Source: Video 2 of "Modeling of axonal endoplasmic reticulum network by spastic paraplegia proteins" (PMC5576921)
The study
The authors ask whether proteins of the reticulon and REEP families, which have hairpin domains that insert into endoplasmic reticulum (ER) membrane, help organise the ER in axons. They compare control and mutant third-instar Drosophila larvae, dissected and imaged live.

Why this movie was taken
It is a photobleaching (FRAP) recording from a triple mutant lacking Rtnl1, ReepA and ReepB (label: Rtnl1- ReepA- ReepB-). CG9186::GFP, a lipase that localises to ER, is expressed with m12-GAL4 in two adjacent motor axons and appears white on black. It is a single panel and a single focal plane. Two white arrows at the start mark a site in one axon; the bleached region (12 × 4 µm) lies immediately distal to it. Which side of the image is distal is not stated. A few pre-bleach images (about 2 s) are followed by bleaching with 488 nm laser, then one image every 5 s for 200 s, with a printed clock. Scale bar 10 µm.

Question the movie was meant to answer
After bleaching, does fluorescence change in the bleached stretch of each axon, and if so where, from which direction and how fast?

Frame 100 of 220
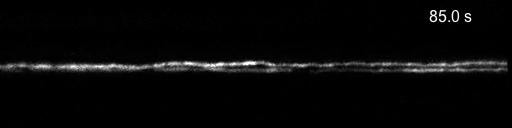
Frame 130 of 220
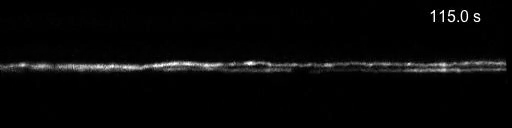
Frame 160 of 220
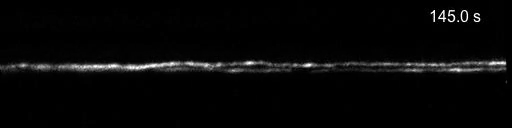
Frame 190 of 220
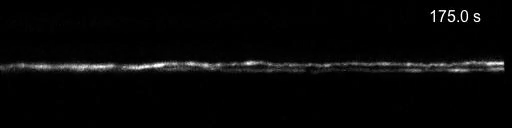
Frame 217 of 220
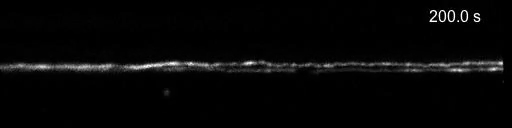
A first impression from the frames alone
A static ER end becomes motile after about 150 s, nearly bridges the gap in steps, then withdraws without joining. Seen: the proximal ER end stays in place until 150 s. It then advances at 155-160 s, slips back slightly by 170 s and jumps roughly 1-1.5 µm by 175 s. It holds for about 10 s and retracts gradually by 200 s to slightly beyond its original place. The distal end hardly moves and no marker rise follows beyond the gap. Known: ER tubules extend and retract on microtubules or motors, and joining needs membrane fusion, for example by atlastin. Inference: the tubule came within about 0.5 µm of a partner and failed to dock or fuse. The defect that keeps the gap open could then be tethering, fusion or a physical obstacle rather than lack of growth. The switch from static to motile could also mean an organelle that filled the gap, such as a mitochondrion, shifted or shrank. Neither organelle nor tethering is visible here.

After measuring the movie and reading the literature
Broken ER end lunges across gap, then withdraws
In one mutant fly axon with a break in its internal membrane network, one broken end stays still for 150 seconds, lunges most of the way across the gap, holds for about 10 seconds and partly pulls back without visibly joining, although the paper lists this gap as stable.

What cannot be answered comes first. Nothing here shows that the two ER ends touched, that fusion or tethering failed, or that a mitochondrion was in the way; there is no z-stack and no marker for any of these. The count is one event in one axon.

The motion itself is clear. Larval motor axons lacking Rtnl1, ReepA and ReepB sometimes have breaks in their ER. In this movie the proximal end of one break stays within a scatter of 0.11 µm for 33 images. It then advances 0.8-1.0 µm, slips back at 165 s, and by 175-180 s is 2.1-2.2 µm beyond its start. It withdraws from 185 s but at 200 s still lies 0.7 µm distal of its start. Drift over this time is at most about 1.7 px against 14 px.

The extended stretch is as bright as the shaft. Its edges are slightly broader than before, 0.31 against 0.24 µm, p = 0.15, so sharpness alone does not exclude tilting into focus. The bright shaft landmark stays put, apart from one ambiguous template fit at 195 s where it is still visible in place; the shaft further back is too plain to test for sliding. Real tip motion remains the best account, about 0.75.

At closest approach about 0.8 µm still separated the ends. The bleached side changed by +1.4±1.2 grey levels; a fully open joint should have added 6-8 in 10 s, one at 1-3% conductance 0.5-4. Only a wide-open joint is excluded.

Advance with withdrawal occurs in 1 of 3 mutant-gap movies. Video 3's end is fixed; Video 4's front advances about 4 µm and stays, with no rise beyond it for about 80 s. Wild type has no gap. One further axon, seen only as a kymograph in Fig 5-figure supplement 1C, moves out and back by eye.

The paper lists Videos 2-3 among 7 of 8 gaps stable over 200 s. The gap does persist, but its end moves. The kymograph in Fig 5A stops at 100 s and the stills miss the peak.

ER tips that grow and retract are known in C. elegans dendrites (PMC6362286). What is left as new is one broken axonal end doing this toward a facing end: a new case of a known kind, from a limited search.

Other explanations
1) Tubule present throughout, tilting into the single focal plane. FOR: edges slightly broader; no z data. AGAINST: stepwise positions both ways, full brightness, vertical centre constant. About 0.15.
2) Whole ER segment slides, as in Video 4. FOR: ambiguous template fit at 195 s; proximal shaft uninformative. AGAINST: bright landmark still, no gap opens behind. About 0.07.
3) Registration, compression or repeated frames. AGAINST: up to 1.7 px drift against 14 px; distal end fixed. About 0.02.
4) Light from the neighbouring axon: a bright particle at the gap at 145 s is gone at 150 s, before the advance. About 0.01.
As reasons for not joining, given real motion: stopped short; failed tethering or fusion (about 0.2); an obstacle such as a mitochondrion. None was tested. Fig 7J shows no obvious plug at EM gaps in other, fixed axons, which is weak evidence.

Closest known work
Nearest: PMC6362286 (opened at passages): C. elegans dendrites; kymographs of ER tubules growing and retracting in wild type, with longer growth and retraction in atlastin mutants. Same: neuronal ER tip extends and withdraws. Left as new: a broken axonal end doing so toward a facing end, in a reticulon/REEP mutant.
PMC6876568 (opened at passages): reticulon-driven ER fission; retraction of disconnected branches, slowed by Rtnl1. Differs: COS-7, overexpression.
PMC7025499 (opened at passages): same group's review; tubules grow and retract, and fusion is proposed to join gaps. General.
PMC5562884 (opened at passages): in vitro, most Sey1p-tethered vesicles fail to fuse; bears on untested mechanism only.
PMC10072275 (opened at passages): Rtnl1 loss at presynaptic ER; no moving gap end in those passages.
PMC5021524, PMC2668765: abstract openings only; atlastin/reticulon balance, reversible neuronal ER fission.

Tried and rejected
Repeated frames, drift, neighbour bleed-through: tested, do not account for the motion. Sharp-edge argument against tilting: weaker than I first wrote; edges are 0.31 against 0.24 µm, p = 0.15. Sliding: not seen at the bright landmark, untestable in the proximal shaft, ambiguous template at 195 s. Mass along the shaft (x 236-308, 2090-2487) too noisy to tell new membrane from stretching. Transfer across the gap: not found; power stated. Video 4 as proof of failed fusion: rejected, because a sub-resolution gap could remain.

